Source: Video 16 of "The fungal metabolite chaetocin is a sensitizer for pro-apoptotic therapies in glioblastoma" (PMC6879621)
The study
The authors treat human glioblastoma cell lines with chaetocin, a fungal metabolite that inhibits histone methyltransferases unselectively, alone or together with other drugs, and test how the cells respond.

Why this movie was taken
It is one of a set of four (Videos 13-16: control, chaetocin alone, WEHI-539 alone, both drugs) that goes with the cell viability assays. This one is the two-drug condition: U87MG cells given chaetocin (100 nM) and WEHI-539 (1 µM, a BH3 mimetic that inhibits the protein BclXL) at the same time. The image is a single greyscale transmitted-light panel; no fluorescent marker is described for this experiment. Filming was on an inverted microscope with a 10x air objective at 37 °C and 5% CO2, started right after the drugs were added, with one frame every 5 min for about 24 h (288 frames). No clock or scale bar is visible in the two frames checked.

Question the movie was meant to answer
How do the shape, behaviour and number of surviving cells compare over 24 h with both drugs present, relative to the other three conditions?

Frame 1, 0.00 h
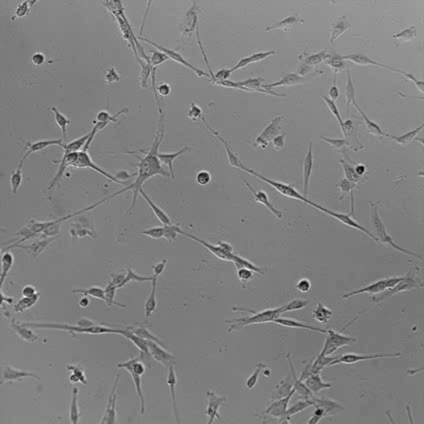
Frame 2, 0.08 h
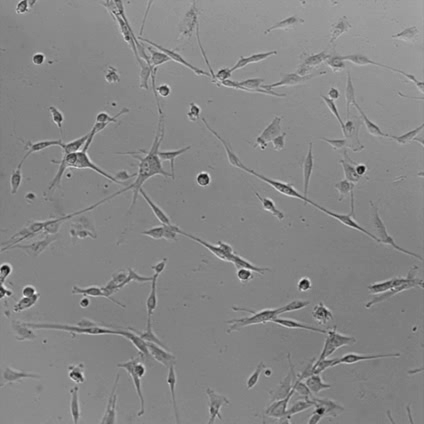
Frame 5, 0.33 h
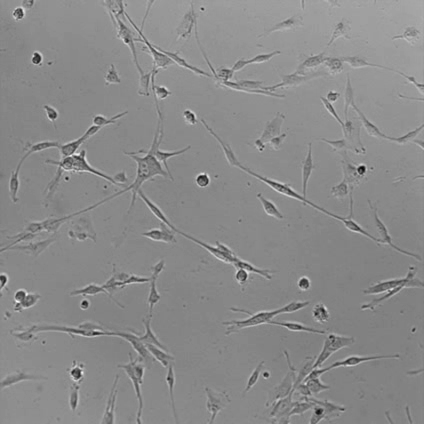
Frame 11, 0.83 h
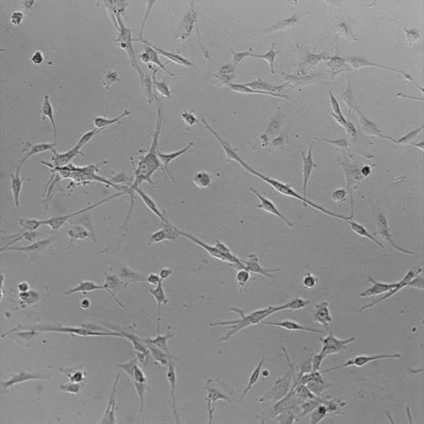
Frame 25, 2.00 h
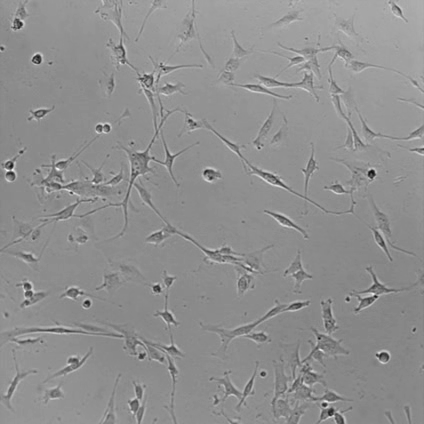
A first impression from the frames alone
All divisions noted fall in the first 3.1 h; none was recognised in the next 21 h, although many cells stayed alive. Seen: one cleavage at 1.67 h, two more by 3.08 h and probably a third. Later rounded cells respread undivided, stayed round or broke up; I recognise no clean daughter pair. Inference: cells already in or near mitosis at drug addition finish, while later cells are stopped earlier in the cycle or die on entry. The drug pair would then have an early antiproliferative effect separate from killing, and spread area alone would mix the two. Caution: the notes were not an exhaustive mitosis count, and some later paired round bodies could be divisions.

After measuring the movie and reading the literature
Clear divisions seen only early under two drugs
In the one field filmed with both drugs, all 5 clear cell divisions fell in the first 3.2 hours and none of the later candidates was a clear division (2 are doubtful), whereas about 15 late divisions were seen with WEHI-539 alone; why they stop, and whether chaetocin alone would do much the same, is not settled.

The timing described by the first reader holds in this movie. Four cleavages are unmistakable frame by frame, at about 1.6, 2.5, 3.0 and 3.1 h, and a systematic search added a fifth at about 0.75 h. All 5 clear divisions therefore fall by 3.2 h. In the remaining 21 h I found no clear division and two doubtful ones, at about 4.7 and 5.9 h, among blebbing or clustered round bodies. A contorting cell at 16.2 h never separates. Contrast is stable.

The same search works elsewhere. It found about 15 late divisions with WEHI-539 alone, about 10 in control (a minimum, because contrast falls late) and about 10 mitotic-looking events with chaetocin alone. Cell loss alone does not explain the drop: from the paper's curve, about four fifths of two-drug live-cell time lies after 3.1 h.

Several results weaken the story. No other movie of the four opened shows an early cluster, so part of the contrast within this field may be chance, and the boundary was set after looking. Counting the doubtful events, the difference from WEHI alone is modest (p about 0.04). Only about 5 of the 10 chaetocin-alone events gave two bodies, and against those 5 the two-drug zero is not significant (p about 0.18). The movies therefore do not show that the pair suppresses completed division more than chaetocin does. The related chaetocin + ABT263 movie has a clear cleavage at 8.8 h and little else: rare division repeats, a strict early window does not.

The cause is untested. Later round cells in the two-drug field mostly stay round, darken or shrink, and at least two respread undivided. They could be dying interphase cells, cells dying in mitosis, or cells slipping out of it. An effect on proliferation separate from killing is unproven, because death before division gives the same record. With chaetocin alone, about five cells bleb or furrow and then look single or stay unresolved; a daughter above or below focus could mimic failed division.

The paper reports G2/M accumulation with chaetocin alone and a falling two-drug count, but no division timing in what I read. The nearest outside paper opened shows that WEHI-539 speeds death in blocked mitosis. What is new is only the division timing in one field: a new case of a known kind. A chromatin marker, replicate fields and live-cell counts in all four conditions are the missing tests.

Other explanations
1. Loss of live cells plus chance. For: cells fall about threefold, few events, window chosen afterwards, early cluster not seen elsewhere. Against: about 79% of live-cell time is after 3.1 h. About 0.2.
2. Chaetocin alone accounts for it. For: G2/M accumulation in the paper; only about 5 completed late divisions in Video 14, not significantly different from 0-2. Against: about 10 mitotic-looking events there, and cell number rising in Fig. 3l. About 0.25.
3. WEHI alone or imaging stress. Against: about 15 late divisions in Video 15. Below 0.05.
4. Missed divisions in clumps, at edges and among debris. For: 2 doubtful events, crowded round bodies, non-exhaustive search. Against: the same search found divisions elsewhere and one the reader missed. About 0.1 that 3 or more were missed.
5. Death in mitosis instead of arrest earlier in the cycle. For: known with WEHI-539 plus mitotic blockers. Against: few large smooth cells that clearly look mitotic. Cannot be separated here; overlaps with the best explanation.

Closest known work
PMC5008013 (opened in passages), nearest opened outside paper: WEHI-539 with mitotic blockers, time-lapse fates in RKO cells; BclXL inhibition speeds death in mitosis and raises death after slippage. Same inhibitor; other drugs and cells. 
PMC6879621 (source, opened): same cells and drugs; G2/M increase with chaetocin alone and two-drug killing; no division timing.
PMC8578663 (abstract only): chaetocin gives G2/M arrest and caspase-dependent death in colorectal cells.
PMC9520339 (abstract only): BclXL activity influences the outcome of mitotic arrest.
PMC4300227 (abstract opening only): chaetocin and T98G glioma proliferation.
Left as new: only the timing of divisions in one chaetocin + WEHI-539 field.

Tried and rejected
Simple disc/pair template: mostly single round cells. Revised template ranked known divisions poorly; one run gave no output. Replaced by a learned scorer, retrained once. Frame 196 in main was used as a training positive in both rounds, then rejected on longer strips. Frames 238, 123 and 251 in main rejected as touching neighbours. Video 12 was scored with fewer candidates (3,966) and unblinded. Limits: daughters in clumps, at edges (one candidate list drops 8 px) or outside the candidate lists; one observer; live cells not counted independently.

